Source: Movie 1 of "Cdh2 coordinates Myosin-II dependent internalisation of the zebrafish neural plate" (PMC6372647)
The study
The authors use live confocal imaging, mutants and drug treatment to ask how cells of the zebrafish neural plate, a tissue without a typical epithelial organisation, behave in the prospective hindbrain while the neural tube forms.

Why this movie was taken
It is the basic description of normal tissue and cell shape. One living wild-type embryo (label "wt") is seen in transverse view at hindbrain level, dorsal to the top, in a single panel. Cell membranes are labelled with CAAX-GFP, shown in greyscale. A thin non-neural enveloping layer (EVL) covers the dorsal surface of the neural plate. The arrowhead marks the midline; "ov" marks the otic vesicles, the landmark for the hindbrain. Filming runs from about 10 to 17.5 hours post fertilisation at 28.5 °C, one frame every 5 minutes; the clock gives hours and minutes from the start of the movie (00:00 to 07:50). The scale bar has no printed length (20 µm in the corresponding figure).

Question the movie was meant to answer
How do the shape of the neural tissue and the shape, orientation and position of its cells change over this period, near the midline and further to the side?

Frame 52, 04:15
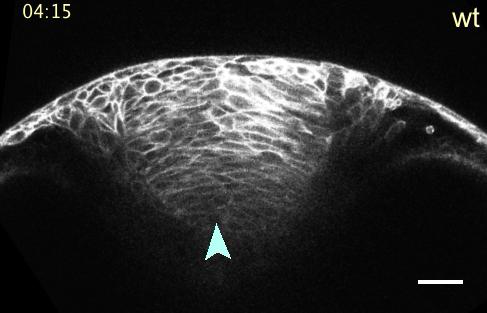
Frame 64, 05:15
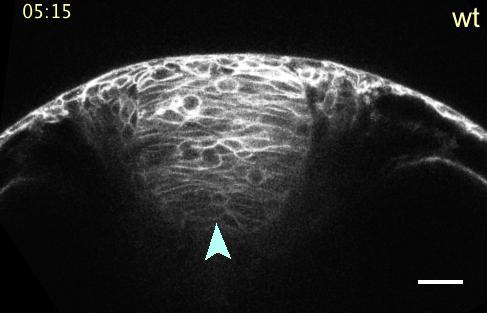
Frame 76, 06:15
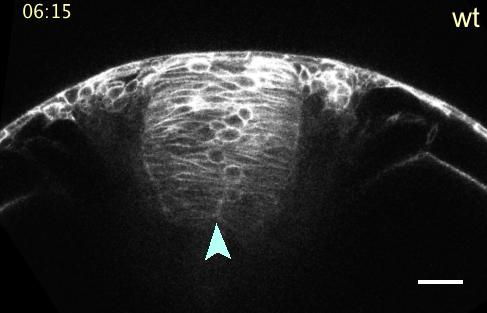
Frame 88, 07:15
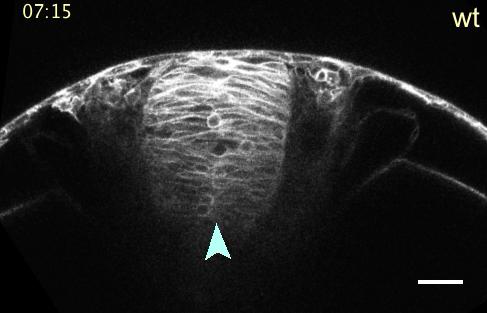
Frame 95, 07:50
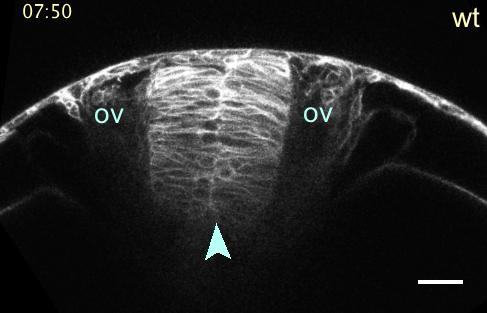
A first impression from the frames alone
A thin-walled dome assembles around a dark space. Disconnected faint strands at 05:20-06:00 become a nearly continuous thin arch by about 06:25-06:55 and a smooth dome by 07:15-07:50. The lateral wall contains a flattened cell-like profile with two membranes. The yolk membrane beyond the dark space stays sharp, so the darkness is not simply lost signal at depth. The dome may be flattened lateral mesoderm or pharyngeal endoderm lining a forming cavity. Its identity and the contents of the space are unknown, and the notes left the outline unidentified.

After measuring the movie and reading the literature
A thin-walled body-cavity sac forms beside the ear
In one living zebrafish embryo, on both sides, faint cells lying on the yolk beside the developing ear give way between about 15 and 17.5 hours to a thin-walled arch over a space with no visible membranes, most likely the first coelomic (future heart) cavity, while the yolk surface at the foot of the arch's outer wall sharpens into a ridge.

What could not be tested comes first. There is no lineage marker, no neighbouring plane and no fluid tracer, and no second movie includes this site at this time. Everything below rests on one embryo, seen on 2 of 2 sides.

The first reader saw a thin arch form over a dark space lateral to the right ear. The pixels confirm it. At 04:20-04:50 faint cells sit directly on the yolk. An upper strand then separates from the yolk, and a lateral clump narrows into a single flattened profile standing on the yolk surface. Roof and wall nearly join around frames 77-82 and form a smooth arch by frames 87-95. From frame 68 the wall moves about 22 px toward the midline, and the roof rises from about 40 to about 60 px above the yolk. A mirror-image arch forms on the dimmer left, where a faint upper line is visible as early as frames 57-62.

The space shows no resolved membranes and is almost as dark as the bath, while the deeper yolk line stays visible. That argues against simple signal loss but does not tell fluid from matrix.

The yolk surface changes too. With a window following the right wall, a sharp corner is present in 0 of 17 frames before frame 70, 10 of 11 in frames 70-80, only 2 of 7 in frames 81-87, and 6 of 7 after; yolk lateral to the wall gives 0 of 42. The left gives 4 of 17, 6 of 11 and 14 of 14, with a noisier trace. The threshold was set after an earlier look, so these are descriptive counts. The dip on the right and the early bend on the left count against a simple pull by the wall.

The best explanation is anterior lateral plate mesoderm lining the first coelomic, probably pericardial, cavity. A light-sheet study of hand2:EGFP embryos reports this field already split dorso-ventrally at 18 hpf, forming the cardiac cavity. The place fits and the stage here is just earlier. A separate lower layer is not resolved, so the split itself is inferred. Drift of a ready-made dome into the plane is the main rival; the gradual, two-sided sequence makes it less likely but it could distort the timing.

The paper does not appear to discuss the structure, although Figs 1a and 5a show it unlabelled. Other figures and supplements opened do not show the site. The mutant's 512 min panel lacks a dome but may not reach its position.

So this is probably an ordinary event seen slightly early. The yolk ridge is the least ordinary part, and its cause is untested. Volumes with hand2 and sox17 reporters would settle identity; cutting the wall would test tension.

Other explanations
(a) A ready-made dome drifts into the imaging plane, about 18%. FOR: single plane, stacks 3-5 um apart, embryo elongating, some profiles last only a few frames (67-70), right corner fluctuates. AGAINST: graded intermediates over more than an hour, a wall profile followed for many frames, both sides change in the same period. It would change the timing, not abolish the structure. Not testable here.
(b) Pharyngeal endoderm or pouch, about 9%. FOR: correct region. AGAINST: single flattened cells lateral to the ear around a wide space do not resemble a pouch (general anatomy, inference).
(c) Vascular, blood-forming or other mesenchyme outlining matrix-filled space, about 6%. FOR: scattered strands early. AGAINST: smooth continuous arch later.
(d) Signal loss or label dilution makes a filled space look empty, about 2%. FOR: injected mRNA, grey values near clipping. AGAINST: the deeper yolk line and the faint wall stay resolved. Poorly labelled cells inside cannot be fully excluded.

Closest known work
PMC8967825 (Hand2 delineates mesothelium progenitors, 2022), text opened in checks, figures not seen: light-sheet imaging of hand2:EGFP from 18 hpf (n = 6) shows a dorso-ventral split lateral to the cardiopharyngeal progenitors forming the cardiac cavity, and LPM cells spreading over the yolk. SAME: place, inferred tissue, cavity formation. DIFFERS, hence what is left as new: the interval before 18 hpf (about 15-17.5 hpf), seen with a general membrane label in one embryo, and the yolk ridge at the wall's foot, not described in the passages read. PMC5962599 and PMC7916704, opened by keyword: nothing on cavity opening in the passages returned. PMC5995544 and PMC4022452: titles and abstract openings only.

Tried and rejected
Ridge-coverage fraction as a continuity measure: early cells and skin also score. Right-side yolk fits of checks: window or trace unreliable late; replaced by a check. 'Two lines beat a parabola' alone: the control passes it too. cdh2/pac as negative control: ends too early, site near field edge. Fig. 5a as an independent embryo: not claimed. Splice check: mean frame-to-frame difference shows no jump across frames 57-95. Nine literature searches gave no title or abstract opening describing the yolk ridge; not proof of absence.

